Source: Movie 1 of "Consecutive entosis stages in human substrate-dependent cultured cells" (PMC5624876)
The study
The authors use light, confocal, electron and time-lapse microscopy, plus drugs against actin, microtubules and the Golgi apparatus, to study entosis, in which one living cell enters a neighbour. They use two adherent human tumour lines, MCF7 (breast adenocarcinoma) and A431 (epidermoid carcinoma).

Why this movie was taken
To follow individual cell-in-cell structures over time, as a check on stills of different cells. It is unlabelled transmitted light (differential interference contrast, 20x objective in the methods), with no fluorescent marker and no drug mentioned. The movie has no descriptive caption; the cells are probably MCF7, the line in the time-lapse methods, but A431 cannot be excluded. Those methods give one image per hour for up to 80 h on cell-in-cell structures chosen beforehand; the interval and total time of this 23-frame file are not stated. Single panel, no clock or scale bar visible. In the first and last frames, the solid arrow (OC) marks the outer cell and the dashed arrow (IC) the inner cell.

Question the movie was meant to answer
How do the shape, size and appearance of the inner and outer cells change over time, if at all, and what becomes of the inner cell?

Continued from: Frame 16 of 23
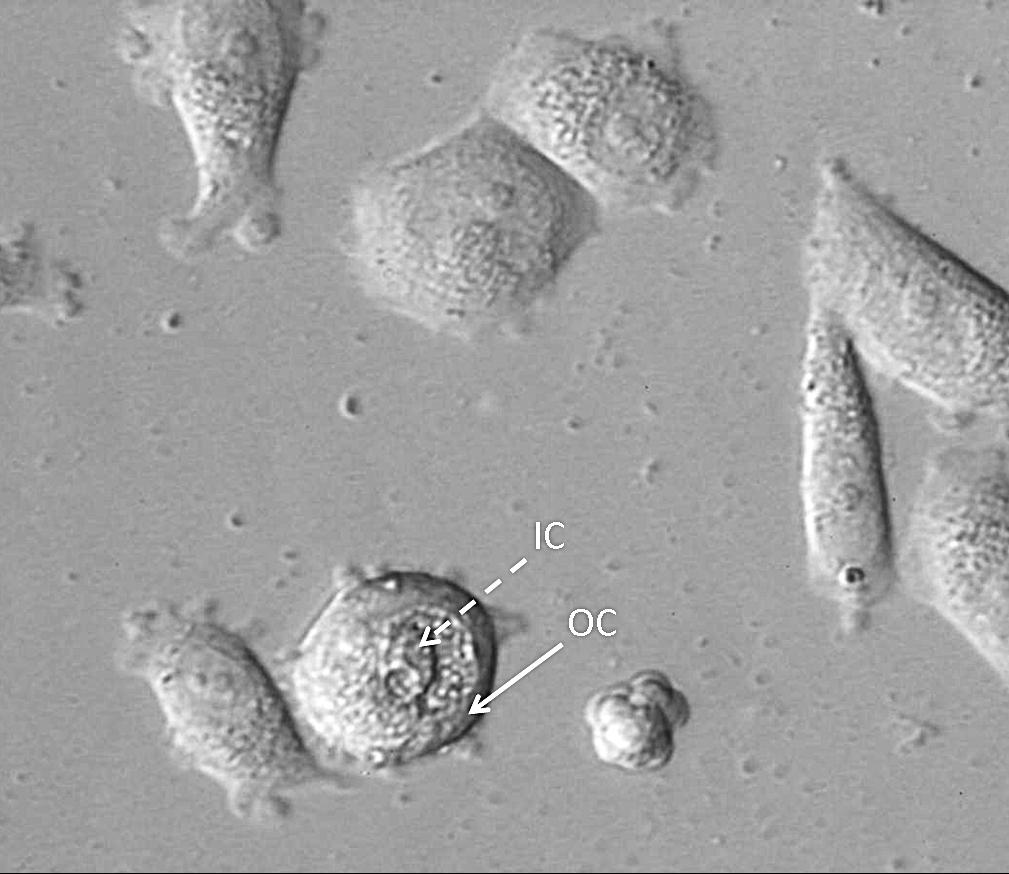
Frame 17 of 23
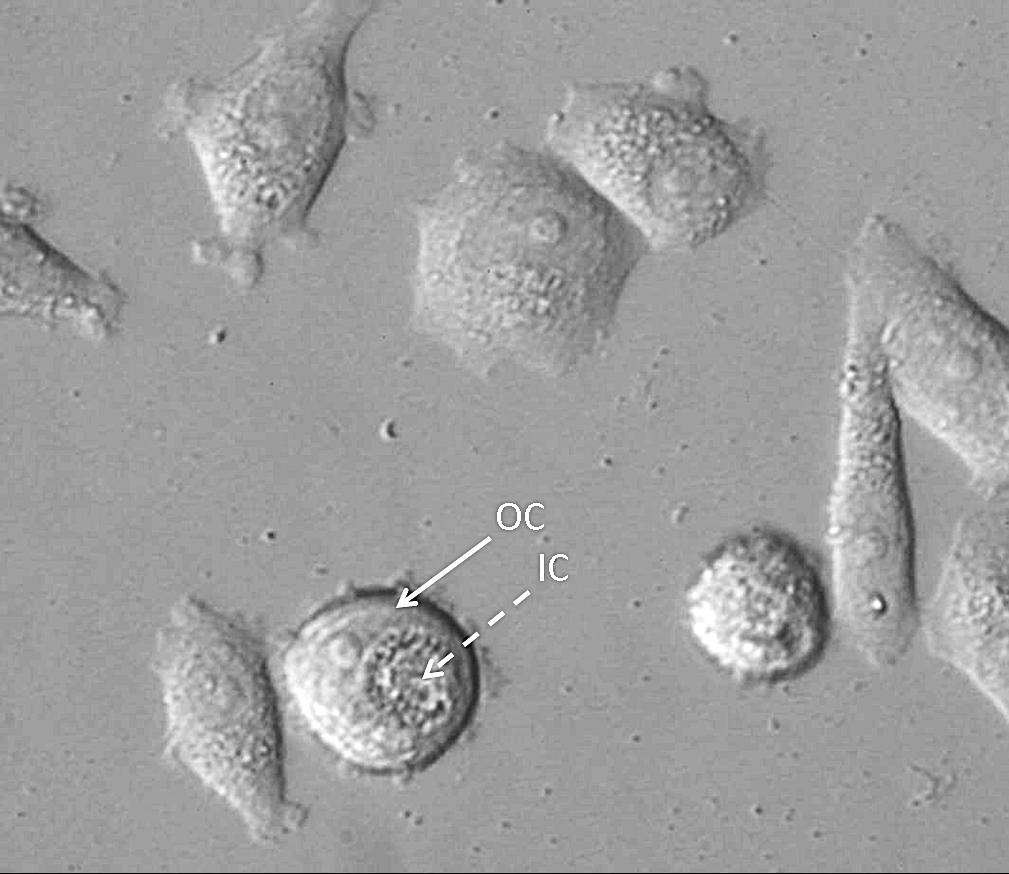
The captive's remains are again a compact, rounded, coarsely granular mass, so the creased, dispersed look in my last note was probably transient, through rotation or focus, and not the mass coming apart. The creased ring is gone, and the granules sit together on the side of the host away from its neighbour, in about half the area of the sharp circle at its widest. The loss of size has continued over several frames in focus, so shrinkage is likely. Condensation during lysosomal degradation remains the best guess, but without markers neither death nor acidification is shown.

The host is smooth and round, undivided and nearly unchanged in size. A small round body lies in its smoother cytoplasm opposite the mass, probably a nucleolus of its displaced nucleus, or a vesicle. Relative to the substrate, the host and its neighbour have both shifted, the host by about a quarter of its width, and the neighbour has elongated and reduced its contact, so the rounded host is probably only weakly anchored.

The lobed cell is no longer recognisable. A larger, rough-surfaced round cell now lies beside the spindle cell, more likely a new arrival than the same cell re-rounded.

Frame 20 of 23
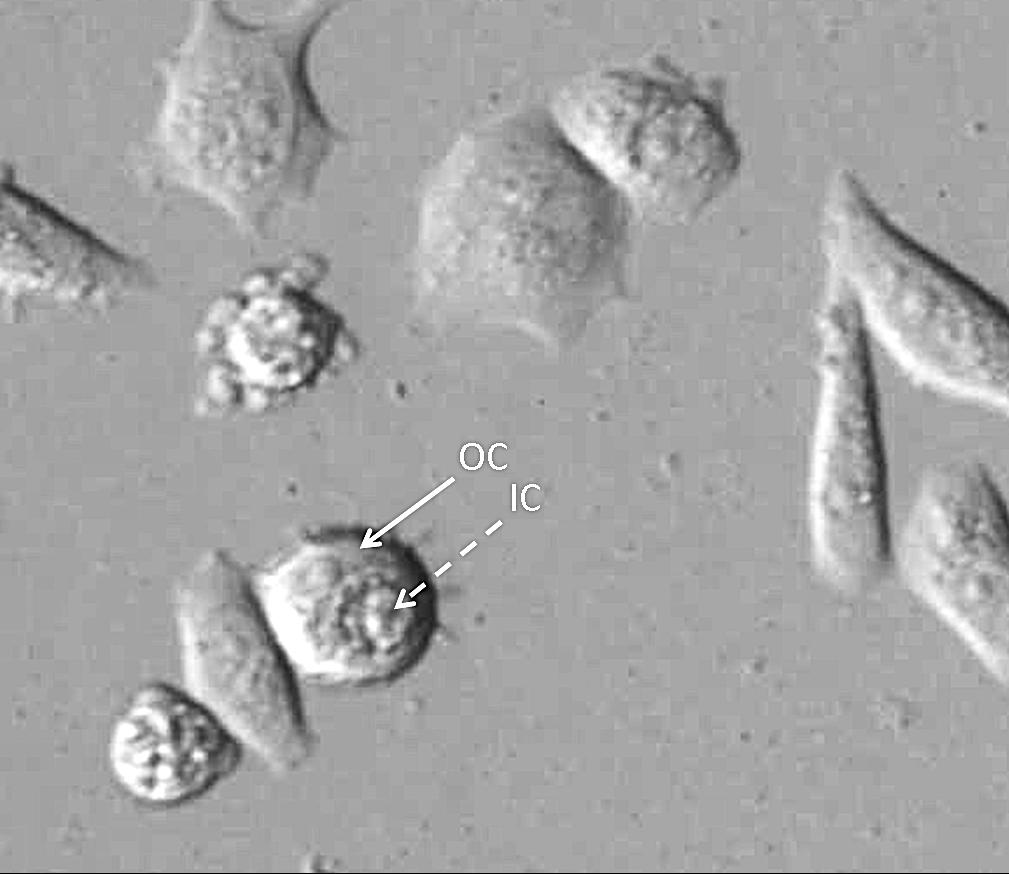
The captive is probably still being broken down inside the host: its granular remains first look more compact still, then are harder to trace among granules spread through the host, and end as a few coarse lumps. Lysosomal digestion could produce this. However, all the cells have lost fine detail in the last image, so focus probably exaggerates the coarsening, and neither death nor acidification is proven.

The host remains undivided and keeps the remains. It reached its neighbour through a tapered bridge, then flattened against it and held that contact, so it can still form adhesions. Its outline is modestly smaller, through rounding, volume loss or focus.

The small round body persists opposite the captive. It matches the size of the nucleolus in a nearby spread cell, so it probably marks the host's own displaced nucleus, though a vesicle is possible.

The rough round cell left quickly, and a blebbed, dying-looking cell and a lumpy round cell arrived nearby, neither evidently expelled by the host.

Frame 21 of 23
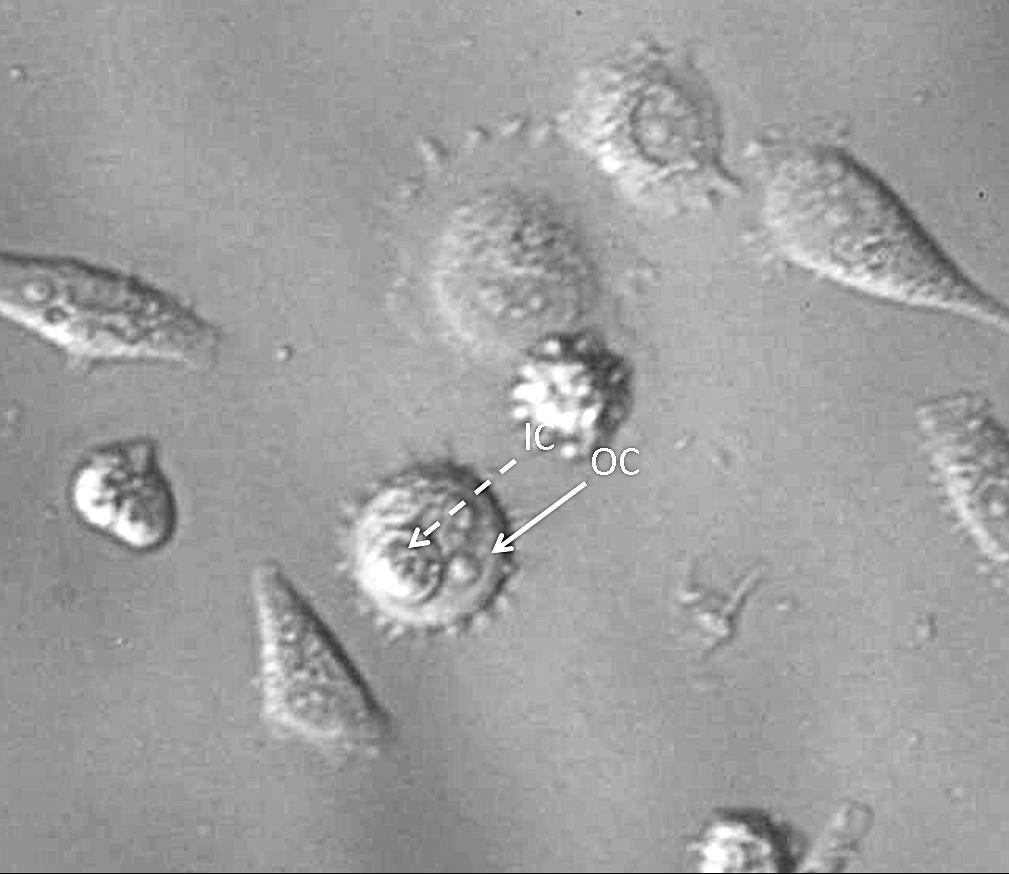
The captive again shows as a compact rounded body within a curved boundary, so my last note's loss of boundary was probably largely focus, and breakdown into scattered lumps is unsupported. It is now about half as wide as the sharp circle at its widest, so its shrinkage has gone on. Coarse granules fill it, but neither digestion nor viability can be settled. It occupies one side of the host; beside it, two small round bodies lie in smoother material, perhaps nucleoli of a displaced host nucleus, or vesicles.

The host remains round and undivided, but has lost its flattened contact with the spindle cell. Many short projections ring its rim, probably retraction fibres or microvilli left by a contracted, weakly attached surface. The broad spread cell has also pulled in, with small remnants around its former margin, so retraction is not confined to the host.

Many cells, along with illumination and focus, change together, so this may be a longer gap. The layout is nevertheless recognisable: the host still has a spindle cell at one side, the broad cell above it with its smaller partner, and an elongated cell off to the side. That supports the same field and pair, although the time skipped is unknown.

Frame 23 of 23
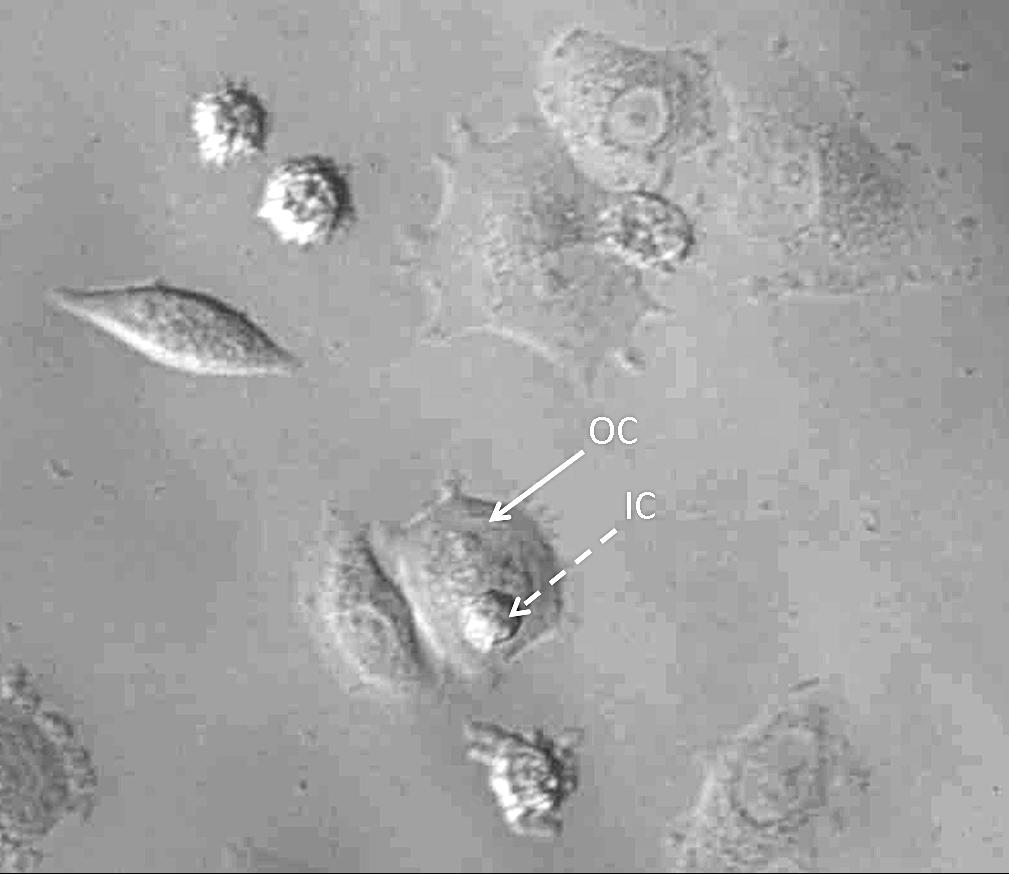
The captive has shrunk to a small, dense remnant while its host survives and spreads again, an outcome best explained by death and lysosomal digestion inside the host. It first became a somewhat smaller round body with a sharp, thick edge and tightly packed contents, then turned into an angular, highly refractile lump of about the same size. The last step is thus a change of texture and shape more than of size: the contents have condensed or collapsed. Its edge is sharp in both states, so focus alone cannot explain how small it is. Water loss may contribute, and without markers neither acidification nor death is proven. The remnant now lies away from the adjoining spindle cell, so it has moved within the host or the host has turned.

The host flattened within its fringe of projections, then pressed a long border against that neighbour, which also spread. It remains undivided, with no sign of release. Other cells flattened too, so the earlier retraction was reversible. The same neighbours persist here, supporting continuity within this interval.

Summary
In entosis, a living cell lies in a vacuole inside a living host; in other work, lysosomes often fuse with that vacuole and digest the captive, although some captives escape or divide [PMC10907354]. This film starts after entry. No clock or interval is given, so times are frame numbers.

At frame 1 the host was spread and anchored, with the captive in its thick body. By frame 4 it had released its neighbours and rounded up, and it stayed mostly round through frame 21, apart from brief attachments. At frame 2 the captive probably still had a nucleus with a nucleolus. Its contents then coarsened (frames 6-9), and it became a sharp circle with concentric granules (frame 11) that widened slightly to about three-quarters of the host's width (frame 12). From frame 14 it shrank stepwise: to about half its peak area by frame 17, about half its peak diameter by frame 21 and about 40% of it by frame 22. By frame 23 it was a dense, refractile lump of that same size, and the host had spread again. Focus and rotation make single outlines unreliable, but the trend holds. Before frame 21 the illumination and cells change abruptly, though the same layout of neighbours suggests a time gap and not another field.

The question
The movie answers mostly for this pair. The captive changed from a finely granular, rounded cell (frame 1) to a coarsely granular one (frames 6, 11), then a more compact mass (frame 17) and finally a small, dense remnant (frame 23). It was not seen to escape or divide, so degradation inside the host is the best-supported fate. The host changed from spread to round (frames 1-6) and back to spread (frame 23), without visible division, and outlived the captive's collapse. Death, vacuole acidification and complete digestion are not shown, because there are no markers and a remnant persists. The unknown interval and the probable gap before frame 21 prevent any rate, and one pair cannot show how typical this is.

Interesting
1. The host rounded up while its captive was large and spread after it shrank. A bulky captive may load the host's cortex or weaken its adhesion. Confidence is low: the host was spread at frame 1 with a full-sized captive, was still round at frame 21 when the captive was half its peak width, and other cells also flattened late. Test by imaging paxillin and myosin in many hosts and in captive-free neighbours.

2. The captive's granules coarsened and formed concentric zones before it clearly shrank (frames 6-11). Its contents may reorganise before its volume falls. Confidence is moderate for the order, low for the cause, since focus contributes. Test with z-stacks, a captive viability dye, LysoTracker and LAMP1, with and without bafilomycin.

3. The captive's outline widened by roughly 15% in diameter while the host was round (frames 7-12), then shrank over many frames. Slight swelling before shrinkage could mark the captive's membrane or the vacuole losing control of water, followed by digestion and export. Other work with a pH sensor finds that vacuole pH stays stable around live captives and drops as they die [PMC7822940], so a drop might fall near frames 12-14. Confidence is moderate for the size trend, low for the cause, because the circle may be the vacuole wall and not the captive. Test with timed z-stacks of separately labelled captive and vacuole membranes, a pH sensor and LC3.

